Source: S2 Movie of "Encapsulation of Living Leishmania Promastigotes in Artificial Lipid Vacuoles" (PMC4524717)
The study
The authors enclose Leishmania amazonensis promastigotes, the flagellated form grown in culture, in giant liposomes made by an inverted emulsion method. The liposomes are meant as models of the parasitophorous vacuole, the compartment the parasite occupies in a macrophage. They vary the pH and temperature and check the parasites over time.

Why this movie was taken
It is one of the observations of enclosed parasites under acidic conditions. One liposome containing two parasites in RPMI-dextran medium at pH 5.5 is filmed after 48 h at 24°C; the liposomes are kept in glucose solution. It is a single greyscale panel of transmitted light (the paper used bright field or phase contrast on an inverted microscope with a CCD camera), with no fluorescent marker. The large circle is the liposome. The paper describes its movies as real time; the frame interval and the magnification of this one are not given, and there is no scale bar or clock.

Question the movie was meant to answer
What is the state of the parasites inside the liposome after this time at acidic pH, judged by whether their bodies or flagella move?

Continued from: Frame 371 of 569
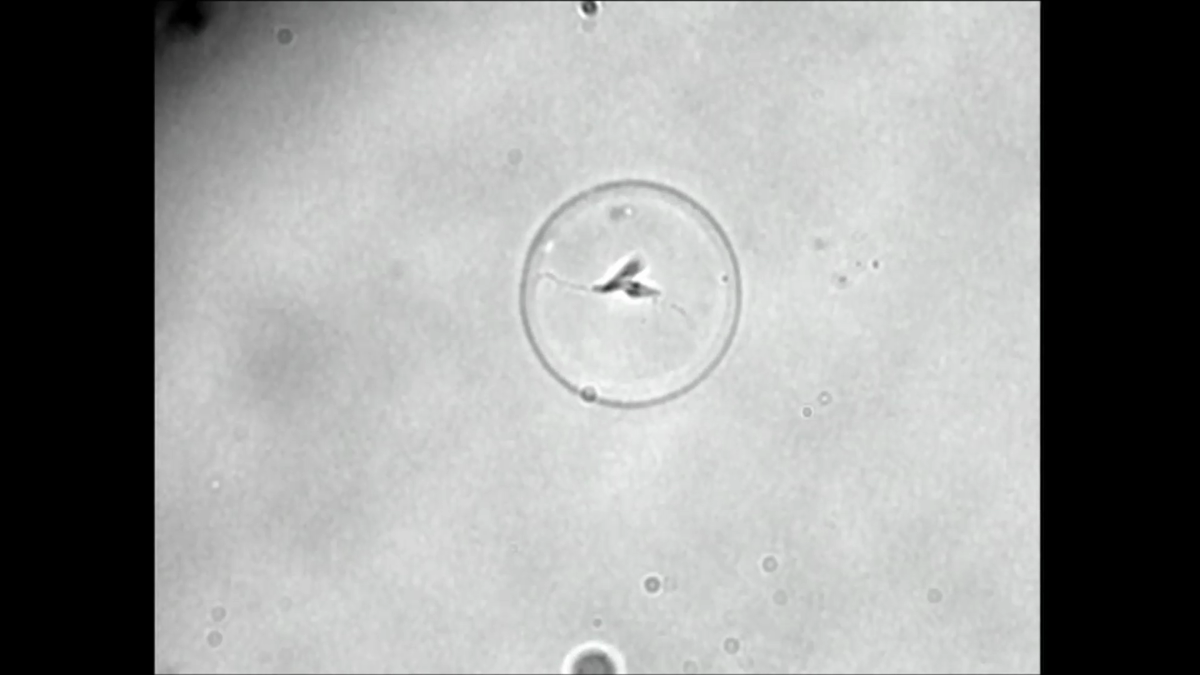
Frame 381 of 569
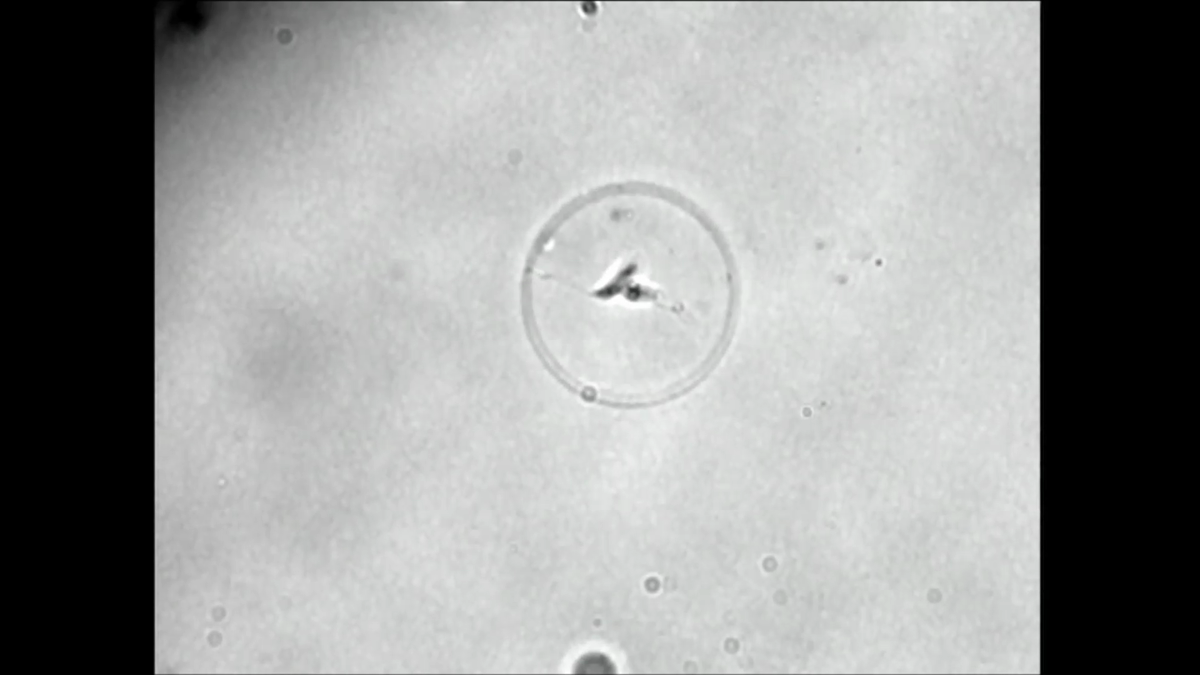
The slender parasite's flagellum gives the clearest sign of active bending. The marked bend near its tip shifts toward the body and flattens while the shaft is still clear, leaving a shallow wave that reaches the membrane before most of it fades. This fits another tip-to-base wave driven by dynein.

The broader parasite's flagellum shows mainly its layout. Its proximal shaft comes into view and links the body tip to the distal part near the membrane, which again fits a full-length promastigote flagellum. A dark spot part-way along it spreads into a small ring within the last few frames. The spot is there before the ring and the focal plane moves throughout, so this is probably a defocused granule or a stretch of shaft seen end-on, rather than a new loop.

The slender body again looks straighter as the focus shifts, its rear sharpening while its front thickens. This supports a cell tilted in depth rather than a flexing pellicle. The broader cell's rear stays against or over its neighbour, and neither cell travels, so flagellar activity still yields almost no propulsion.

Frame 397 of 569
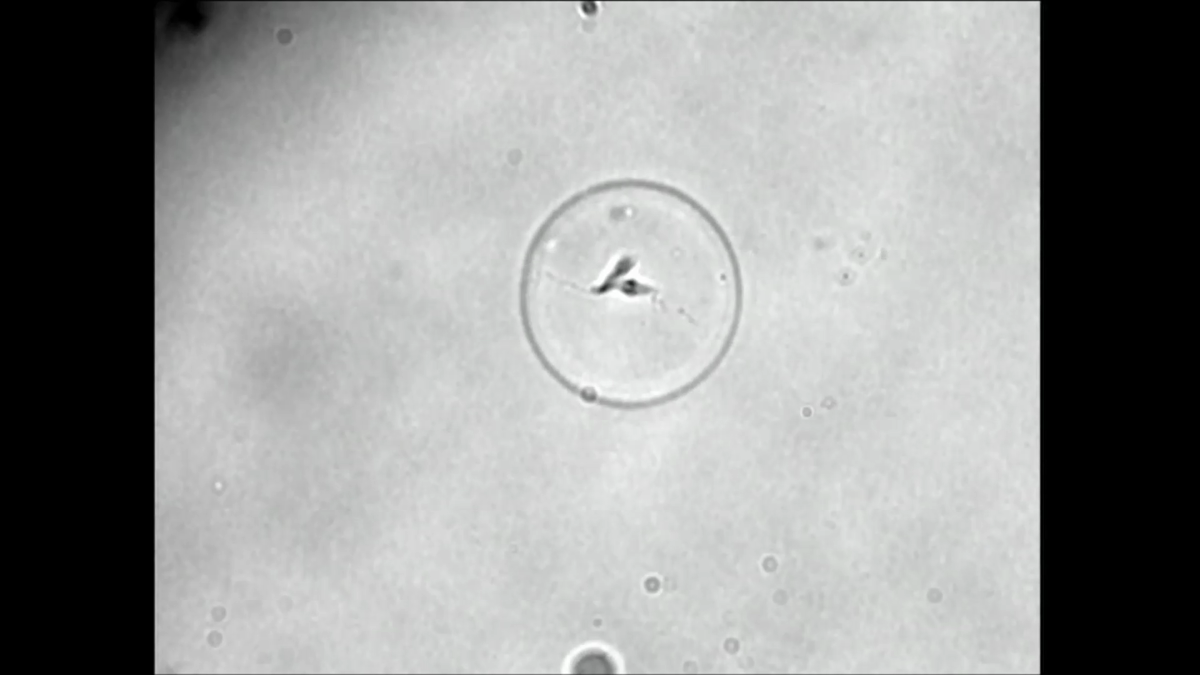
The broader parasite's flagellum may be bending near its base, but focus blurs the evidence. Late in the interval, its shaft changes within a few frames from a slightly kinked line leading away from the body tip to one that turns sharply beside the body, with a separate distal stretch still visible further out. The membrane outline sharpens strongly over the same frames, so part of this change could be another depth coming into view; dynein-driven bending is possible rather than shown. The small ring on its flagellum stays in place while focus drifts, then shrinks back to a dark spot, as a defocused granule would, or a short stretch of flagellum seen end-on.

The slender parasite's flagellum arches near its tip, then lies in a shallow wave, so it is probably still beating. Its front bend reappears as focus returns, again fitting a body tilted in depth. The pair still goes nowhere, its bodies touching or overlapping.

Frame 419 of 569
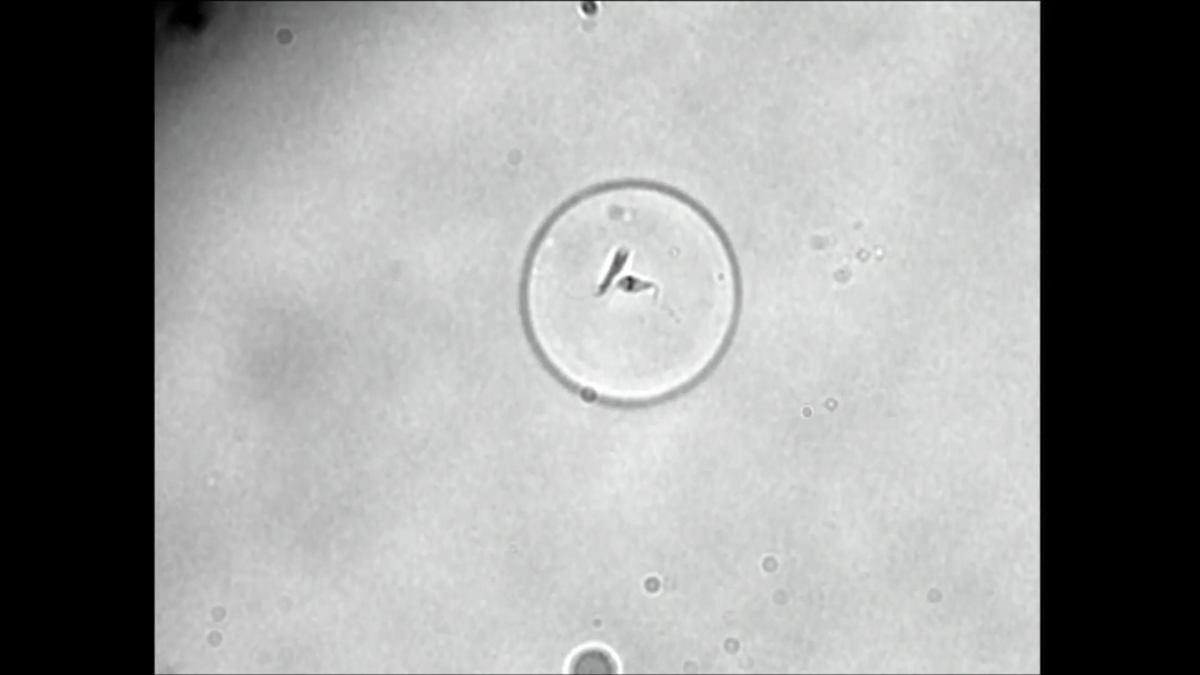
The broader parasite holds the sharp bend near its flagellar base almost unchanged through this interval, while the visible distal stretch draws only slightly closer to the body. Each successive image shows nearly the same shape, over a stretch in which its neighbour earlier completed several beats, so its axoneme is probably bending very slowly or pausing in one shape. Leishmania flagella that cannot beat can still hold a curve (PMC7595685), so a static bend by itself is weak evidence of dynein activity.

The slender parasite's flagellum loses contrast, partly recovers, and ends as a faint arc dipping below its earlier line. Active bending is likely, but the thickened membrane outline shows that focus shifts at the end.

With that shift, the slender body appears straight again and a gap separates the two cells, the third such coincidence, so neither changed shape nor separation is established. The broader cell remains a full spindle, and neither parasite travels.

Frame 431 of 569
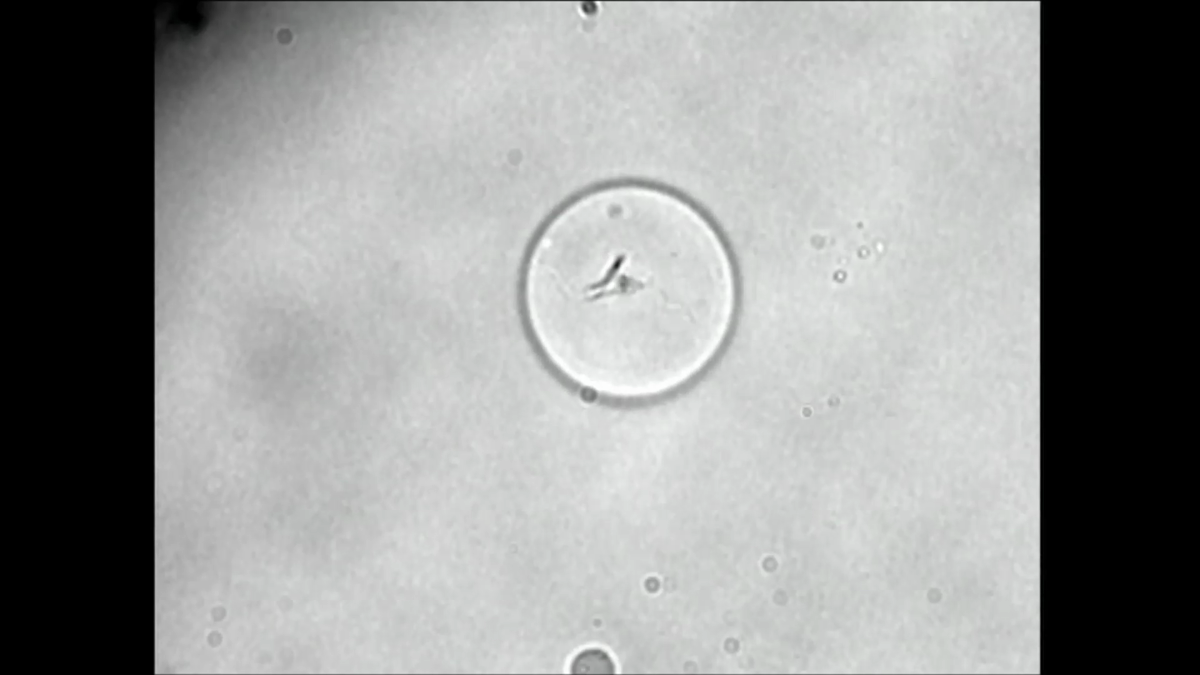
The broader parasite's flagellum is probably still driven by dynein: after holding a sharp bend near its base, it opens over a few frames into a long undulating shaft running from the body tip almost to the membrane. The axoneme had therefore not locked in one shape, which fits slow or intermittent bending. Focus drifts throughout and could exaggerate the change, but would not easily redirect the flagellar base.

The slender parasite's visible flagellum moves from a faint dipping arc to a wavy line angled the other way, also suggesting active bending, though a different depth may be in view.

As focus moves, the slender cell's front splits into two dark lines with a bright strip between them. Its flagellum reverses contrast in the same way, becoming a bright line, so the pair of lines is probably the two edges of one defocused, tilted cell front rather than a second body. Where the lower line runs close to the broader cell's rear, touching or overlap remains possible, but division is not shown. Neither cell travels.

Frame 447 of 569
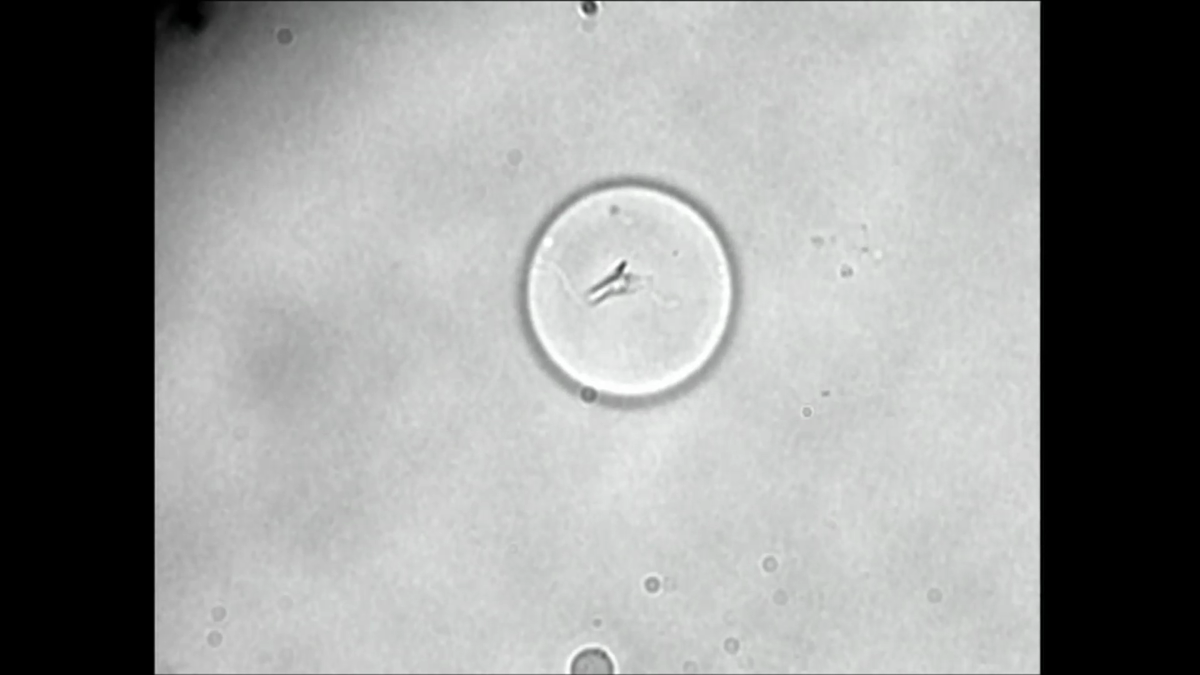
Both flagella nearly stop for much of this interval. The slender parasite keeps its full-length promastigote flagellum, but its shaft moves between images by only about a third as much as during its earlier beat. It becomes continuous from the membrane to the body as granules sharpen, so most of its change is refocusing, and its outline alters only modestly, to an arch near the membrane and a straighter stretch toward the cell. A pause in dynein-driven bending is likely, though the blurred, reversed contrast could hide small waves.

The broader parasite's flagellum also holds one wavy shape until the last few frames. Its distal stretch near the membrane then disappears, and the remaining shaft ends in a short wave with a bend. This suggests that active bending resumes, though the distal part may simply lie at another depth.

The two dark lines at the slender cell's front run parallel, with a bright strip between them, and its flagellum approaches their shared end. This again fits two edges of one tilted body. Neither parasite travels.

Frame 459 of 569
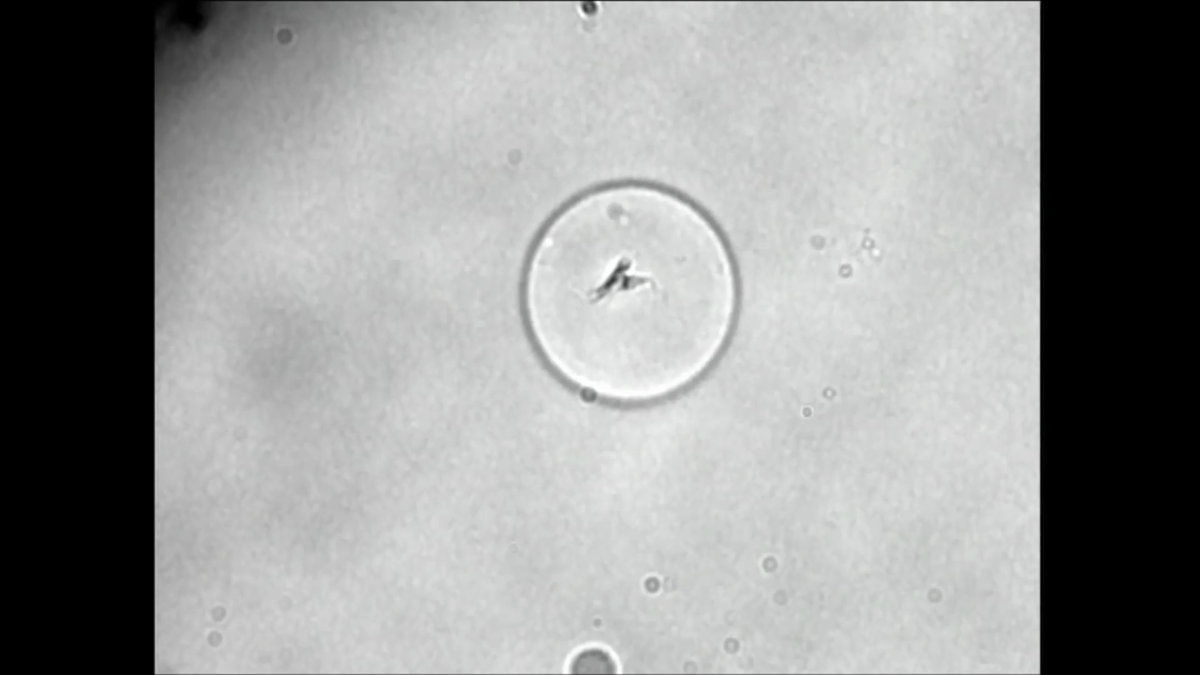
The broader parasite's flagellum probably keeps bending under dynein power. While the membrane and granules hold steady focus, the small hook at its visible end opens over a few frames into a gently wavy shaft angled away from the body. Refocusing cannot easily account for that, though the end could still tilt in depth. The slender parasite's flagellum changes less, with shallow waves shifting along a shaft that still reaches the membrane, so its activity in this interval looks weak or slow.

The focal plane then moves quickly. Both distal shafts fade, leaving a short proximal piece on the slender cell and a downturned one at the broader cell's tip, so neither flagellum has shortened. The two parallel edges at the slender cell's front close into one thick, straight body with only a slight fork at its flagellated end. This supports reading them as the outline of one tilted cell, and gives no sign of division. The broader cell reappears as a compact spindle close beside it, and neither parasite travels.

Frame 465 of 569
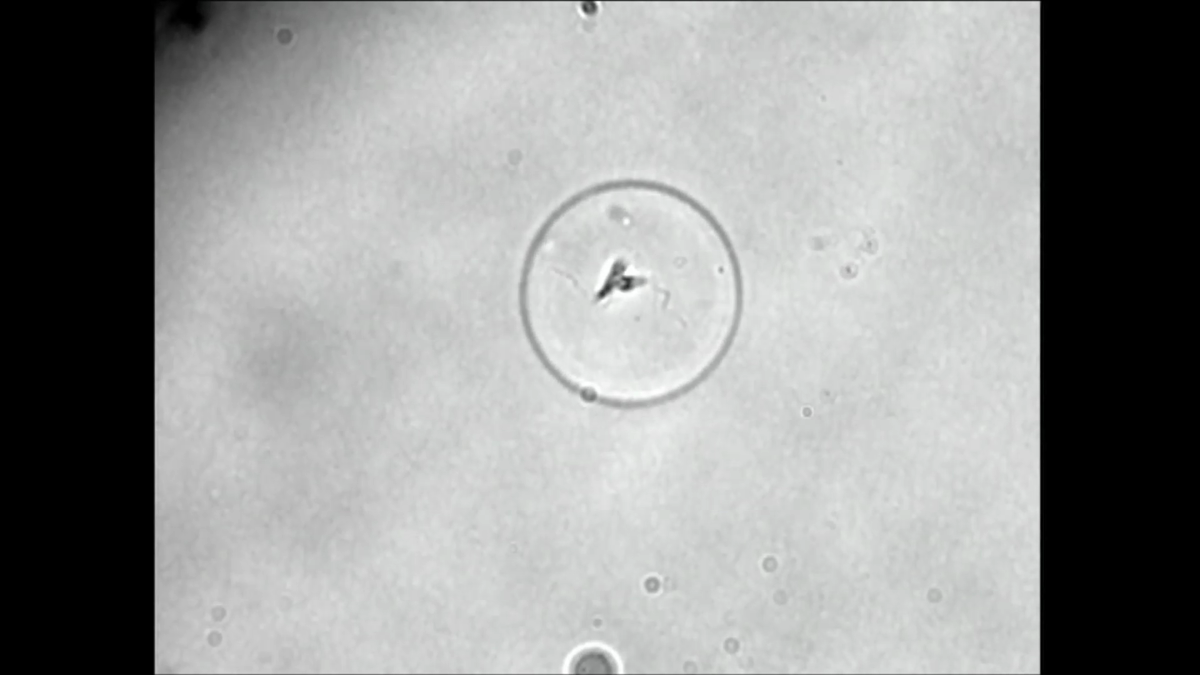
Both parasites still carry long promastigote flagella, but these few frames reveal their arrangement in depth more than any new beating. As the membrane outline thins with refocusing, the short proximal piece on the slender cell fades and a gently wavy distal stretch appears toward the membrane. The broader cell's flagellum likewise comes into view further out, as a sharply bent segment followed by a separate faint distal piece. In both cells visibility passes from base toward tip, so each shaft probably slopes through the focal plane. The broader cell's bend changes little once it is clear, so its axoneme is probably bending slowly or pausing, and dynein-driven motion cannot be separated from refocusing here.

The fork at the slender cell's flagellated end resolves into one dark, tapered tip with only a faint line beside it, again fitting one tilted cell rather than a dividing pair. Its rear blurs while the broader cell's rear meets or overlaps its middle, leaving contact possible but unproven. Neither cell travels.

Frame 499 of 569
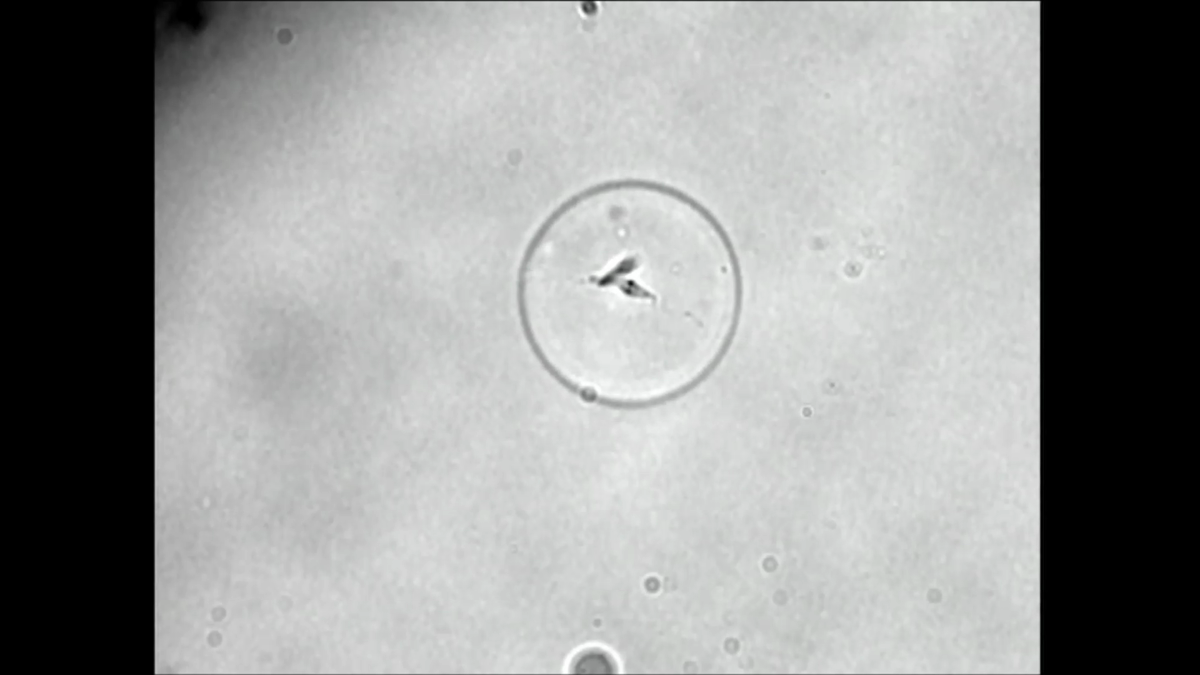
The two parasites turn together by roughly 25–30 degrees, probably driven by their flagella. The turn slows toward the end; the angle between the bodies changes little, so contact or close fluid coupling is likely here despite their earlier independent swings. The membrane stays similarly focused, and the vesicle's granules do not circle with the cells, which argues against bulk rotation of the contents.

The broader cell's flagellum bends sharply near the body, and this bend slides outward until it lies close to the membrane, after which the middle of the shaft drops from view. This is a slow base-to-tip bend, followed image by image, and it runs while the pair turns. Leishmania is known to use such beats to reorient, by about thirty degrees per beat in one study (PMC5110981), so this stroke is a good candidate for the cause, although tilt and passive rotation could contribute. The slender cell's flagellum straightens almost to the membrane, takes a shallow wave, then fades to a short proximal piece, probably through tilt.

The pair pivots without travelling, so motility persists after 48 h of acid, but yields turning rather than forward swimming.

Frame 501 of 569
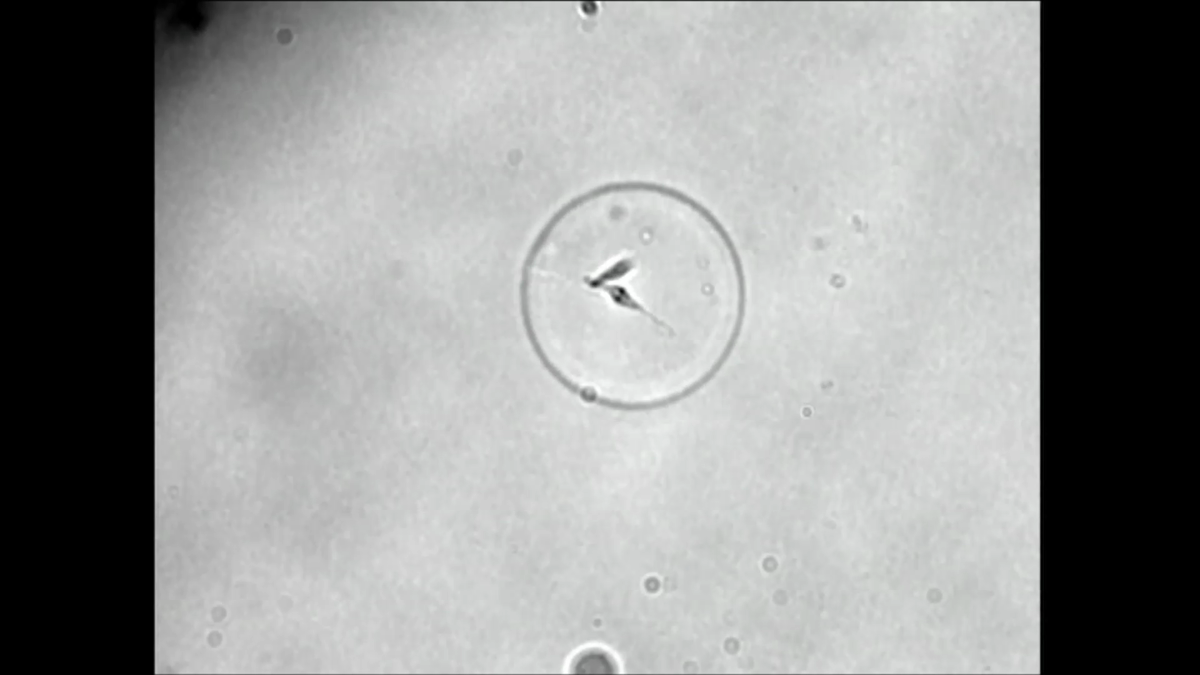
The broader parasite's flagellum has taken a new shape, but this cannot be timed, because the recording almost certainly skips ahead here. Nothing changes for one frame; then the parasites, the vesicle with its granules and the loose particles outside all change position at once, while debris that looks stuck down stays put.

Across the gap, the broader cell's flagellum goes from a downturned basal piece with a separate distal stretch to a nearly straight shaft, continuous from the body tip and bent only at its visible end. Active bending plus tilt is likely, and its promastigote length is again clear. The slender cell's basal piece has faded, and a faint line reaching the membrane is probably its distal flagellum out of focus.

Both bodies have turned slightly the same way, perhaps 5–10 degrees, and shifted a little toward the slender cell's flagellum. They still lie close together, perhaps touching. No comparable jump occurs earlier in the recording, so the bending described over a few frames before this point is not an effect of such skips.

